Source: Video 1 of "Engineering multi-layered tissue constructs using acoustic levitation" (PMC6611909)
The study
The authors want a laboratory model of the airway lining, in which bronchial epithelial cells and fibroblasts are cultured in direct contact. They compare ways of bringing the two cell types together and follow the cells by time-lapse microscopy.

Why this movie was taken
It shows co-culture with epithelial cells supplied as a suspension of separate cells, without acoustic levitation. Green: human bronchial epithelial line 16HBE14o- expressing GFP. Red: human fibroblast line MRC5 expressing DsRed. In Video 1 both suspensions are mixed and cultured together; in Video 3 the epithelial cells are added to an already confluent fibroblast layer. Single fluorescence panel, followed over 72 h. Frame interval is not stated; no clock or scale bar is visible in the frames supplied.

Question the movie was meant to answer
How do separate epithelial cells and fibroblasts behave, and how are they arranged relative to each other, during co-culture?

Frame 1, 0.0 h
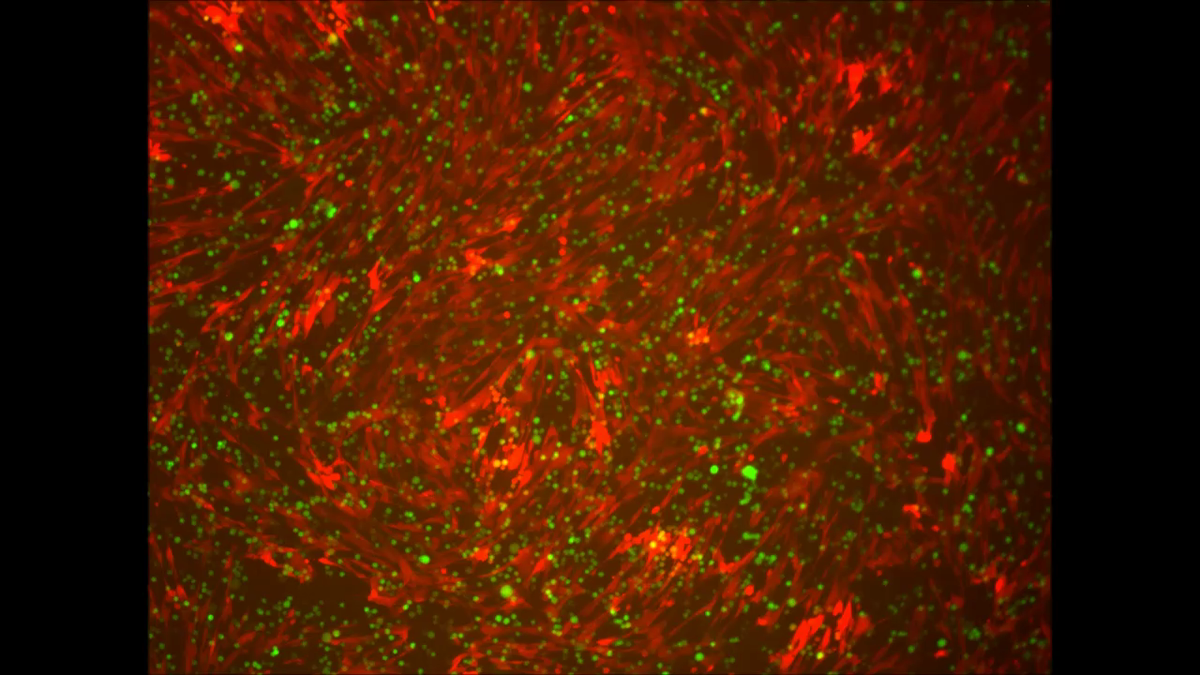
The two cell types that meet beneath an airway surface are here placed in direct contact, without the basement membrane that normally separates them. MRC5 fibroblasts, reported by DsRed, are mesenchymal: they grip matrix through integrins, crawl singly and align with their neighbours. 16HBE14o- bronchial cells, reported by GFP, are epithelial: in other cultures they join through tight junctions into sealed layers [PMC7569203]. The study's other two films show an epithelial sheet and separate epithelial cells laid on a confluent fibroblast layer, which leaves this one as the culture made by mixing both suspensions. It asks whether singly delivered cells form a layer or intermix.

At the start the fibroblasts are already spread, spindle-shaped and aligned in swirling streams, whereas the epithelial cells are round and mostly single, with a few small clumps. If both were seeded together, filming must have begun after the fibroblasts had attached and spread; the frames alone would also fit epithelial cells added later. The fibroblasts are not confluent, because some gaps between streams are more than ten epithelial-cell diameters wide. Many epithelial cells overlap fibroblasts and others lie in the gaps; a widefield view cannot prove height. Brighter, rounded fibroblast clusters may be piled-up, high-expressing or poorly attached cells.

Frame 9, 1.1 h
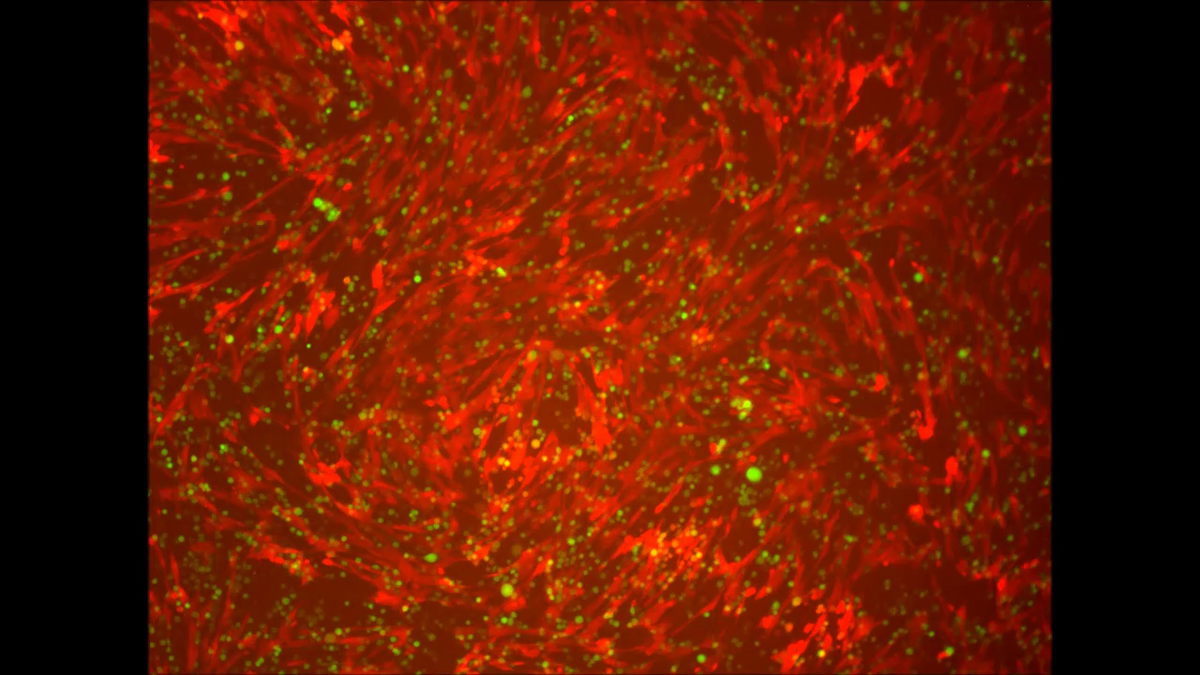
Most of the epithelial cells are still in the earliest phase of adhesion. After about an hour they remain round and separate, with no visible flattening or joining into sheets. Integrin contacts and cadherin junctions may be starting to form, but they have not yet reshaped these cells. Some are evidently still loosely held: near the upper left, two neighbouring loose groups come together within about 0.7 h into one compact chain. Rolling or medium flow could bring such cells together as readily as crawling, and cell-cell adhesion would then keep them joined.

The fibroblasts largely keep their streams, as expected of cells that were already anchored before filming. A few gaps between them become clearer and hold fewer epithelial cells than before, perhaps because fibroblasts are pulling back locally or unattached cells are shifting away. The DsRed rise also lifts the cell-free background while GFP fades, so it probably reflects imaging, not new expression or epithelial loss.

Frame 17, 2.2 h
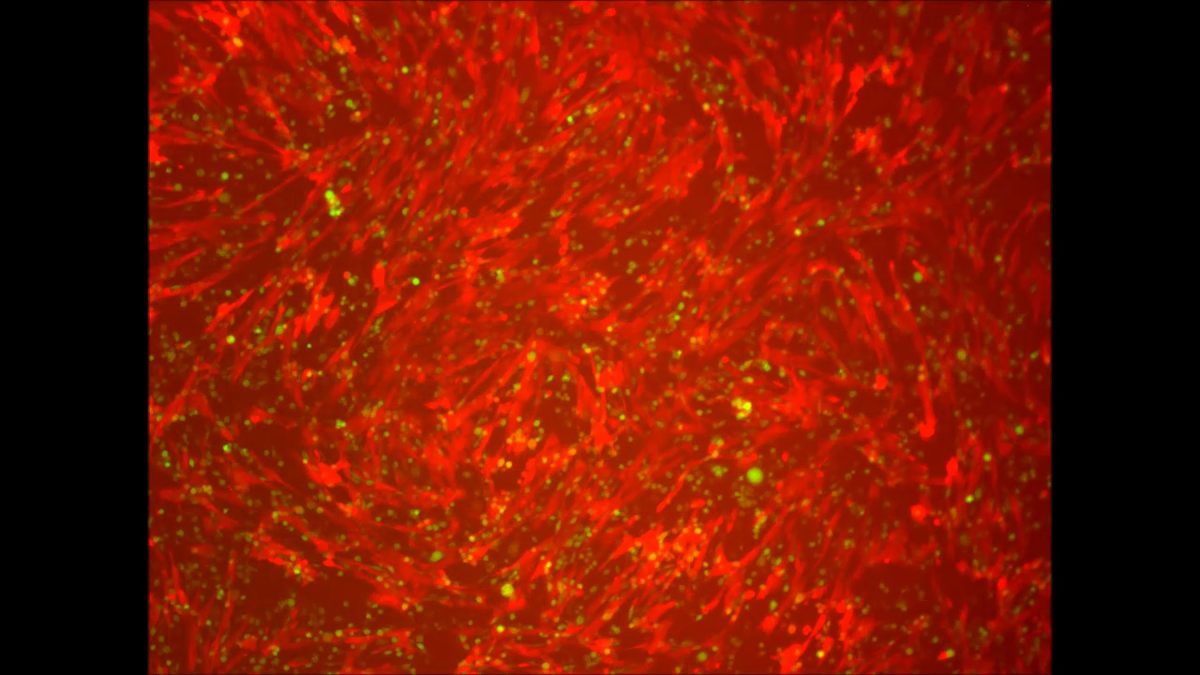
The epithelial cells are beginning to elongate along the fibroblast streams, although they are far from building an epithelium. More than two hours in, most remain small, separate bodies. Their long axes, which had no relation to the local fibroblast direction at the start, now agree with it clearly more often than chance, and the change appears between about 1.1 and 1.8 h. First protrusions that follow aligned fibroblasts or their matrix would do this, so contact guidance probably starts as soon as the cells gain grip; touching pairs settled in a groove could add to it.

The compact chain at upper left pivots between about 1.4 and 1.8 h, then holds its new orientation. Its cells turn together, so they are probably adhering to one another more firmly than to what lies beneath; traction from underlying fibroblasts or medium movement could have turned it. Other bright epithelial clumps stay in place, so mobility differs between groups.

The fibroblasts keep their alignment and main gaps, showing no broad retraction or invasion by the newcomers. DsRed signal continues to rise steadily even in the gaps, which again argues against fibroblast growth as its cause.

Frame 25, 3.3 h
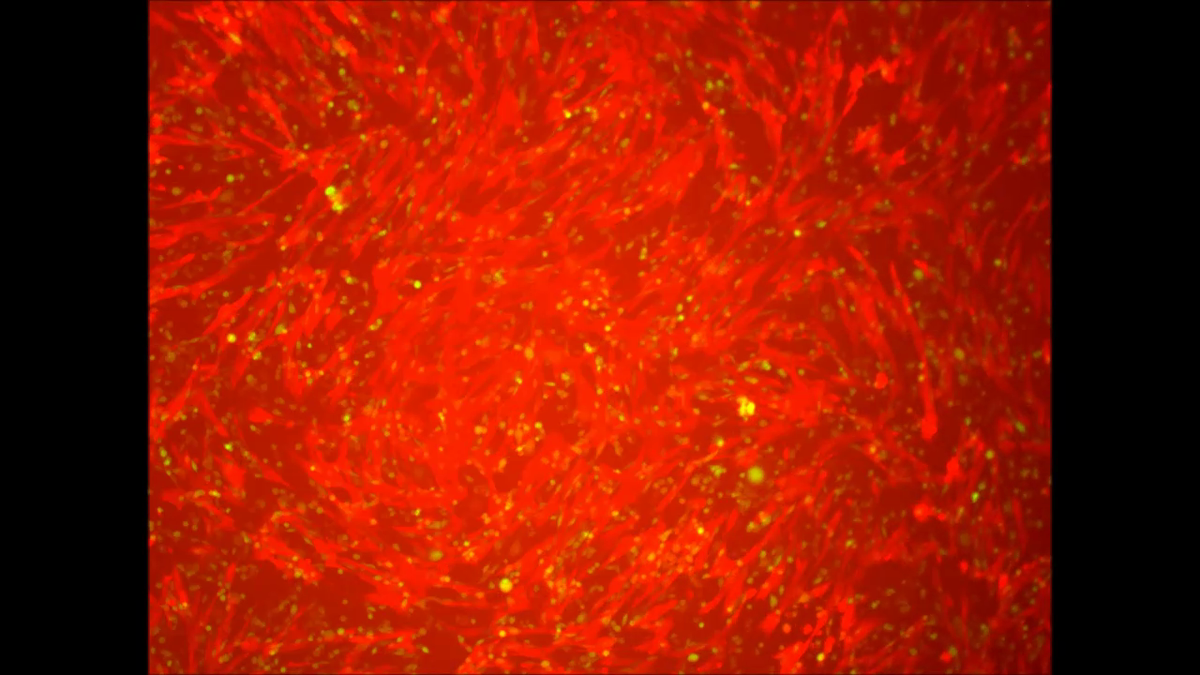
The epithelial cells are slowly spreading, having already taken on the direction of the fibroblasts. Among the fibroblasts in the centre and lower half, more of them now look oval or slightly drawn out, many with their long axis along the local fibroblast stream. Their shape lengthens gradually while the degree of alignment no longer rises, as expected if contact guidance sets direction early and integrin- and actin-driven spreading then proceeds along it. Passive squeezing between fibroblasts could look similar.

Spreading is uneven: several bright single cells stay round, and the upper-left chain and the larger clumps stay compact and nearly in place. Cells already bound to one another may have less contact with what lies beneath. No continuous epithelial sheet has formed.

The fibroblasts keep their streams. Their apparent closure of central gaps is unreliable, because DsRed signal goes on climbing in steps across cells and background alike, too fast for growth or new expression.

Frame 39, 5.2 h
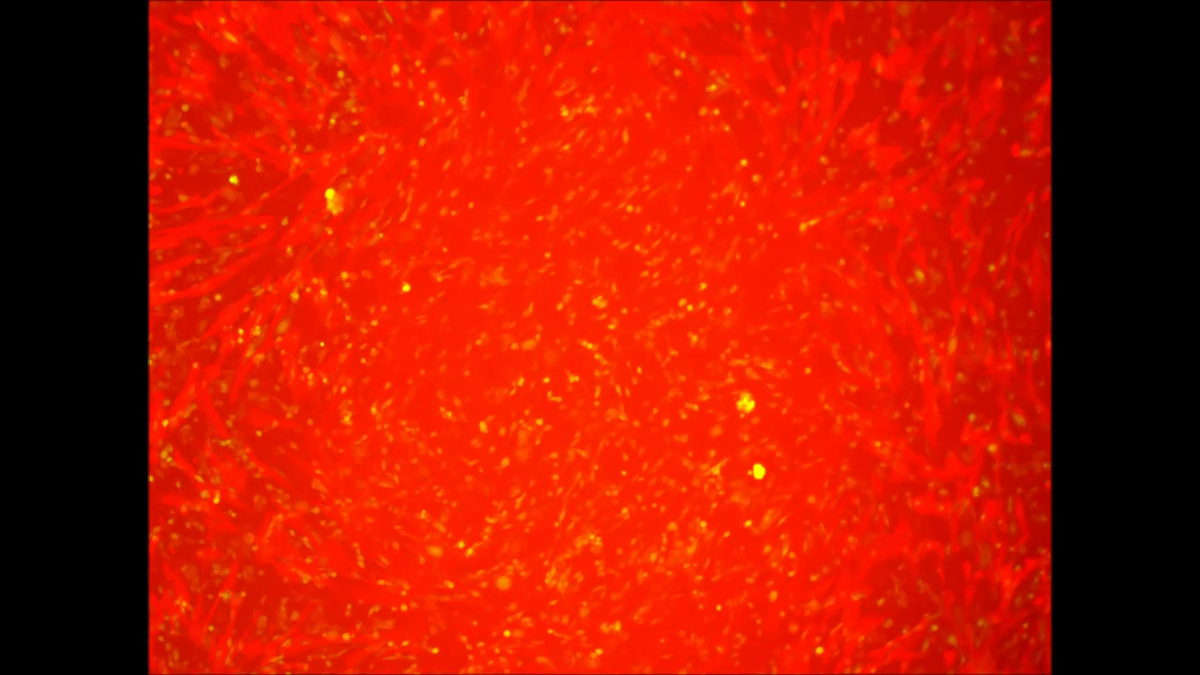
The epithelial cells stay spread and aligned, but they still form no sheet. Many in the centre are short and drawn out along the fibroblast streams, and some lie end to end in short files. Their elongation and alignment are about what they were at 3.3 h, so this persistence supports contact guidance over passing shape changes; the files may be early cadherin contacts or simply cells lined up in the same groove. Some cells remain round, so attachment is still uneven.

The larger aggregates behave differently. The upper-left chain keeps its place and looks slightly more compact. Below the right-hand clump, a broad, blurred epithelial body becomes small and sharp between 4.0 and 4.3 h while its neighbours stay equally focused, so it probably settled from above onto the layer, though abrupt rounding is possible. The bright body near the bottom instead grows dimmer and more diffuse, perhaps flattening or lifting out of focus.

DsRed saturation after 3.6 h hides the central fibroblasts and gaps; toward the edges their streams persist.

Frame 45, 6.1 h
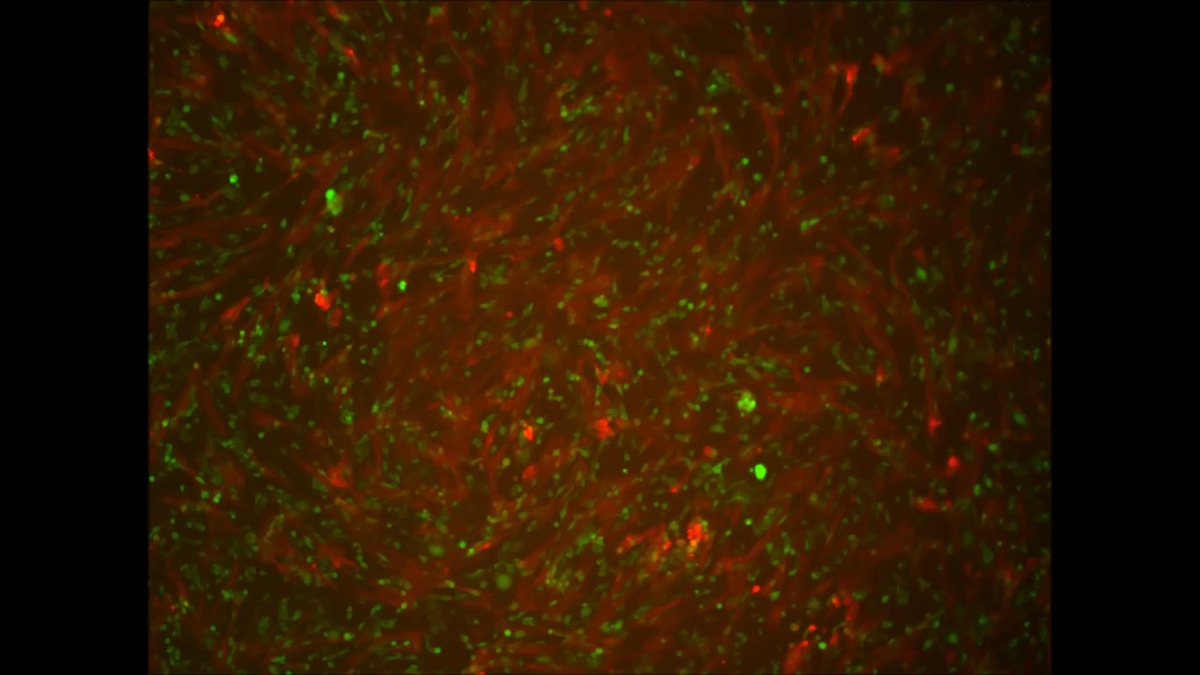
The fibroblasts still form aligned streams, and the epithelial cells are spreading over or between them rather than displacing them. The recording is blank from about 5.5 to 5.8 h; DsRed then returns far lower across cells and background, which is an imaging reset. It confirms that the earlier rise was not fibroblast growth, and that the gaps which seemed to close had only been masked.

With GFP contrast restored, many epithelial cells in the centre and lower half prove to be short and drawn out along the fibroblast streams, supporting the earlier reading of contact guidance. They look more numerous because they are easier to see, so this is no evidence of division. Others remain round, and none have joined into a sheet.

The upper-left chain and both right-hand clumps hold their places and stay compact, probably because cell-cell adhesion outweighs spreading. Scattered compact, DsRed-bright fibroblasts, including a cluster low in the centre, may be piled-up, rounded or high-expressing cells; the saturation before prevents dating them.

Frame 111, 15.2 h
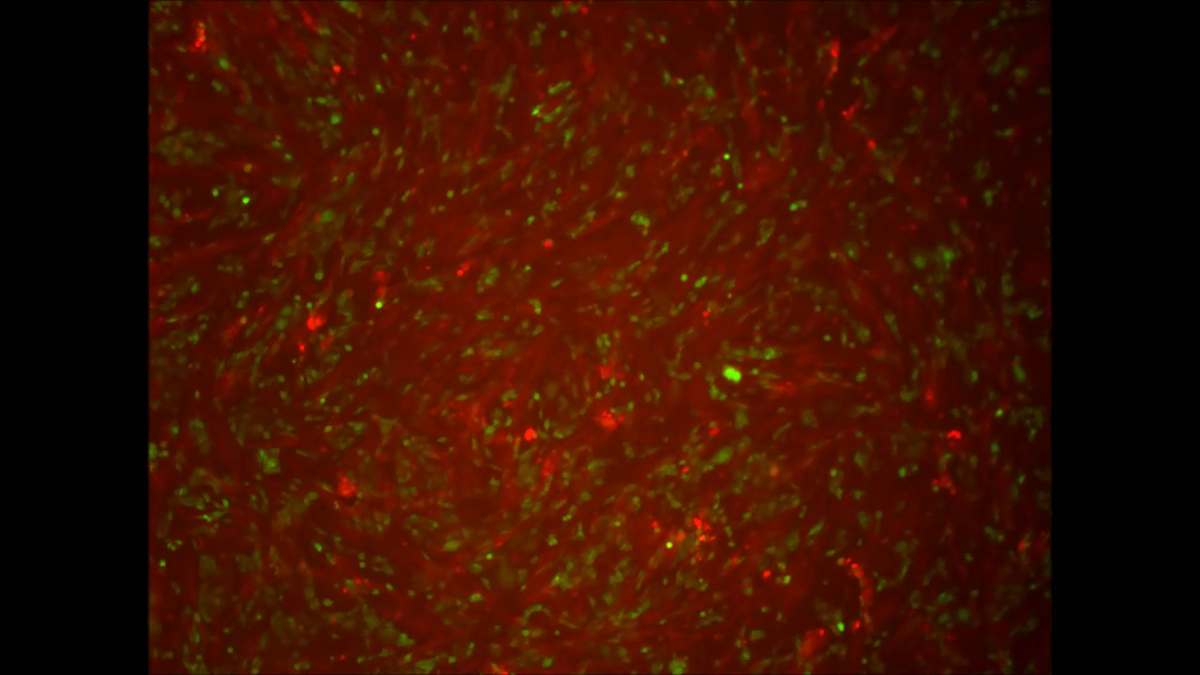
The epithelial cells are now shifting from single attachment to small islands. In the left and lower-left regions, many separate cells give way to broader, patchy groups, including a compact patch at lower left by 15.2 h. Crawling cells that meet and hold one another through cadherins would do this; spreading and division could add to it. No continuous sheet exists, and cells in the central streams remain mostly short, aligned and separate.

Two larger aggregates spread. The upper-left chain loosens by 9.1 h, then draws out along the fibroblasts by 10.6 h and becomes faint. The lower right-hand clump flattens abruptly between 10.6 and 12.1 h. The earlier idea that cell-cell adhesion outweighs spreading therefore held only temporarily for these two. The upper right-hand clump instead becomes smaller and denser, so its adhesion may still dominate.

Fibroblast streams persist. The whole field turns slightly, almost rigidly, suggesting dish movement rather than migration, and renewed DsRed haze makes gap closure uncertain.

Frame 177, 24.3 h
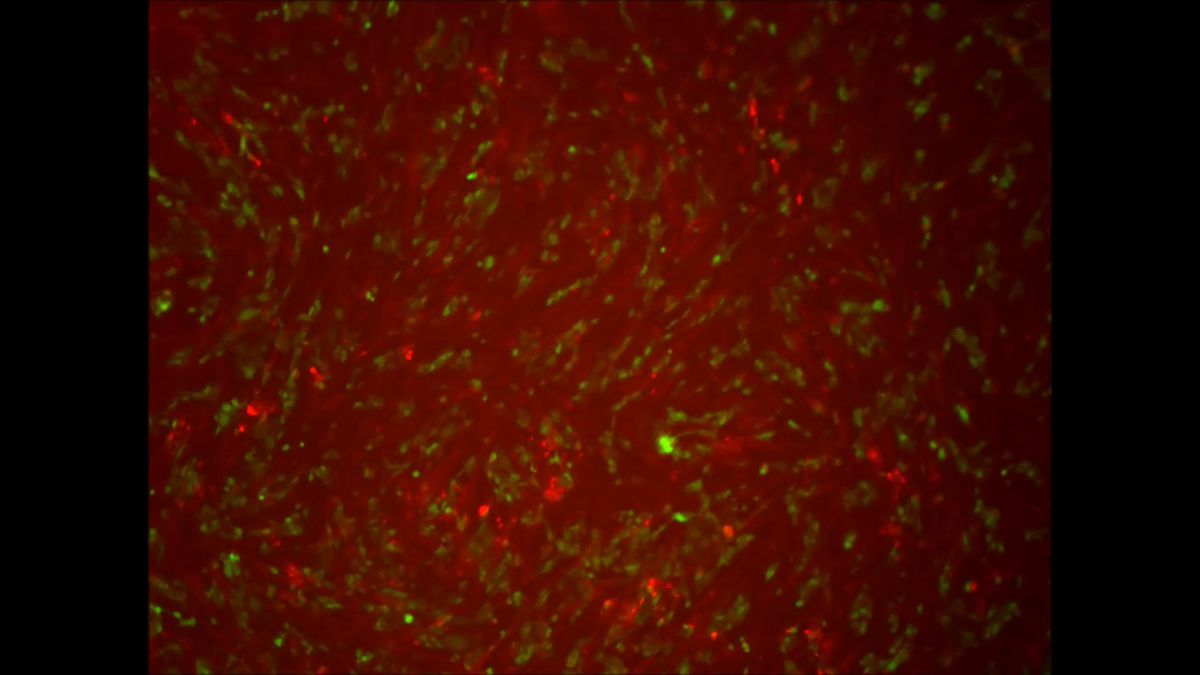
The epithelial cells are now gathering into longer strands and larger islands, leaving wider stretches of fibroblast layer between them. In the central streams, many formerly separate cells form files along the fibroblasts by 24.3 h. Lower in the field, broader patches grow more distinct, and fewer small round cells remain. Probably cells crawl along the aligned fibroblasts, meet and keep cadherin contacts, so guidance shapes the strands while cohesion clears the spaces between; division may add cells. This coarsening looks more like early sorting than layering, since no sheet covers the fibroblasts.

The bright right-hand clump stays compact until about 19.7 h, then becomes lobed beside epithelial strands. Its cells are probably starting to spread, so here too the dominance of cohesion looks temporary.

The DsRed-bright fibroblast clusters largely keep their relative positions while the field shifts and turns slightly, again suggesting dish movement. Fibroblast outlines are blurred by haze, so their own remodelling cannot be judged.

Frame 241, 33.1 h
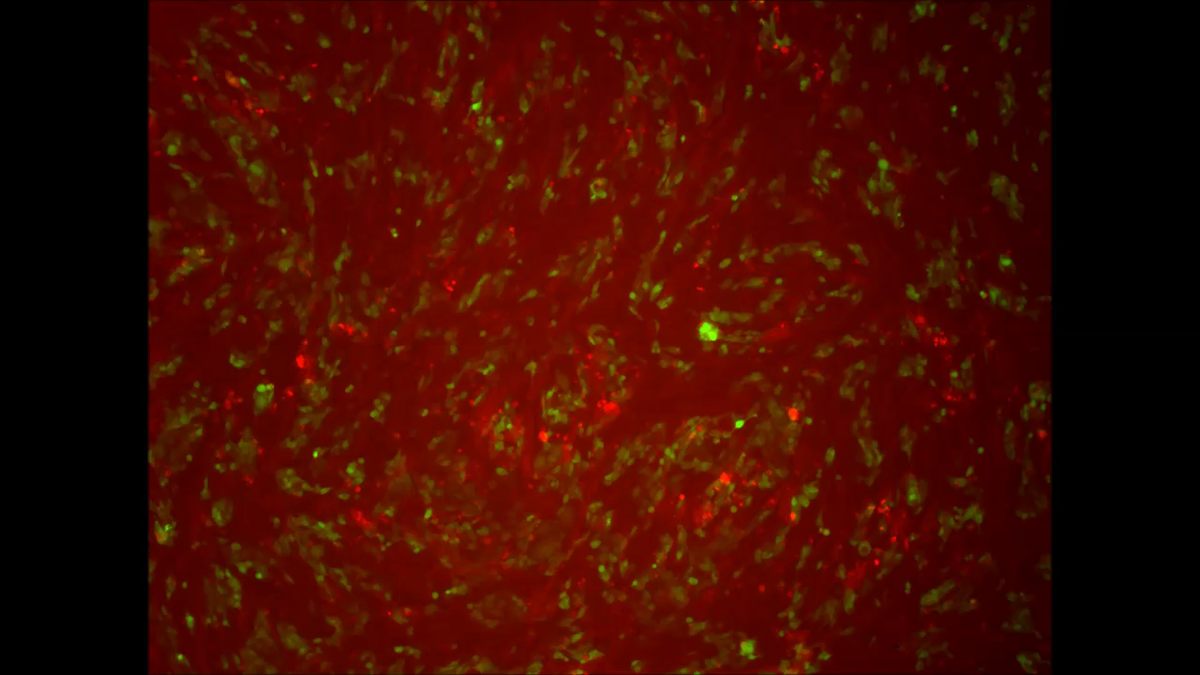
The epithelial cells continue to consolidate into islands and strands, but slowly, and they still do not cover the fibroblasts. By 33.1 h many look broader and flatter, with more side-by-side contact in the central and lower patches, while open stretches of fibroblast layer remain between groups. Cadherin adhesion probably holds these groups together; spreading and division could both enlarge them. Near the bright clump, several files still follow the fibroblast streams, so guidance persists alongside cohesion.

The bright clump stays compact and ends rounder, so my suggestion that it was starting to spread was premature. Below it, a single bright epithelial cell draws out into a spindle by 28.7–30.2 h, then shortens to a small body with a thin process by 33.1 h. This fits extension and retraction during crawling, though rounding before division or death is possible.

Epithelial groups and DsRed-bright fibroblasts shift together, mostly between 27.2 and 30.2 h, as expected of dish movement, which brings new islands into view at the bottom; these are not evidence of growth.

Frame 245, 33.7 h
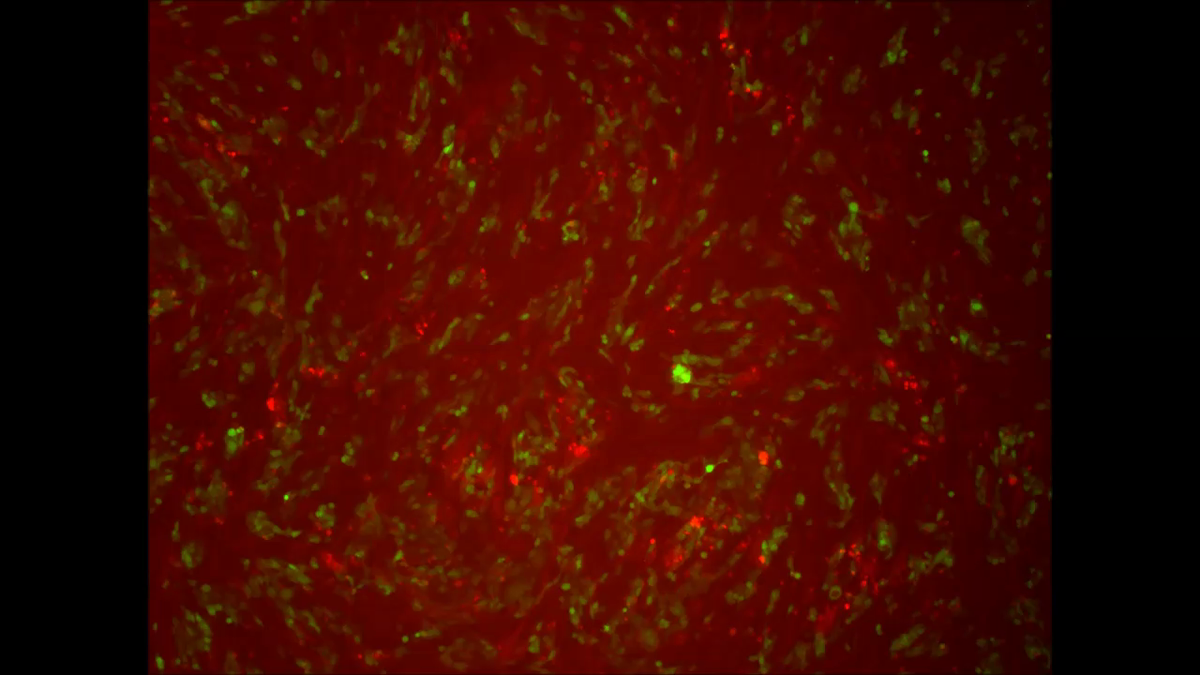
The co-culture does not visibly reorganise over this half hour: the epithelial islands and strands keep their shapes, contacts and places on the fibroblast layer. Between 33.2 and 33.5 h, epithelial groups and DsRed-bright fibroblasts all shift together by the same amount, with their spacing intact. Cells crawling at their own speeds could not do this, so the dish or stage moved, and the cells entering at the top and leaving at the bottom are not evidence of migration or loss.

The bright clump also keeps its place beside the neighbouring epithelial files. If the dish was physically disturbed, this suggests that even this rounded aggregate is now anchored, unlike the upper-left chain that pivoted in the first hours.

The single bright cell below it stays compact and keeps its thin process, without dividing or fragmenting. A pause after retraction remains plausible, but half an hour is too short to exclude rounding for mitosis or early death.

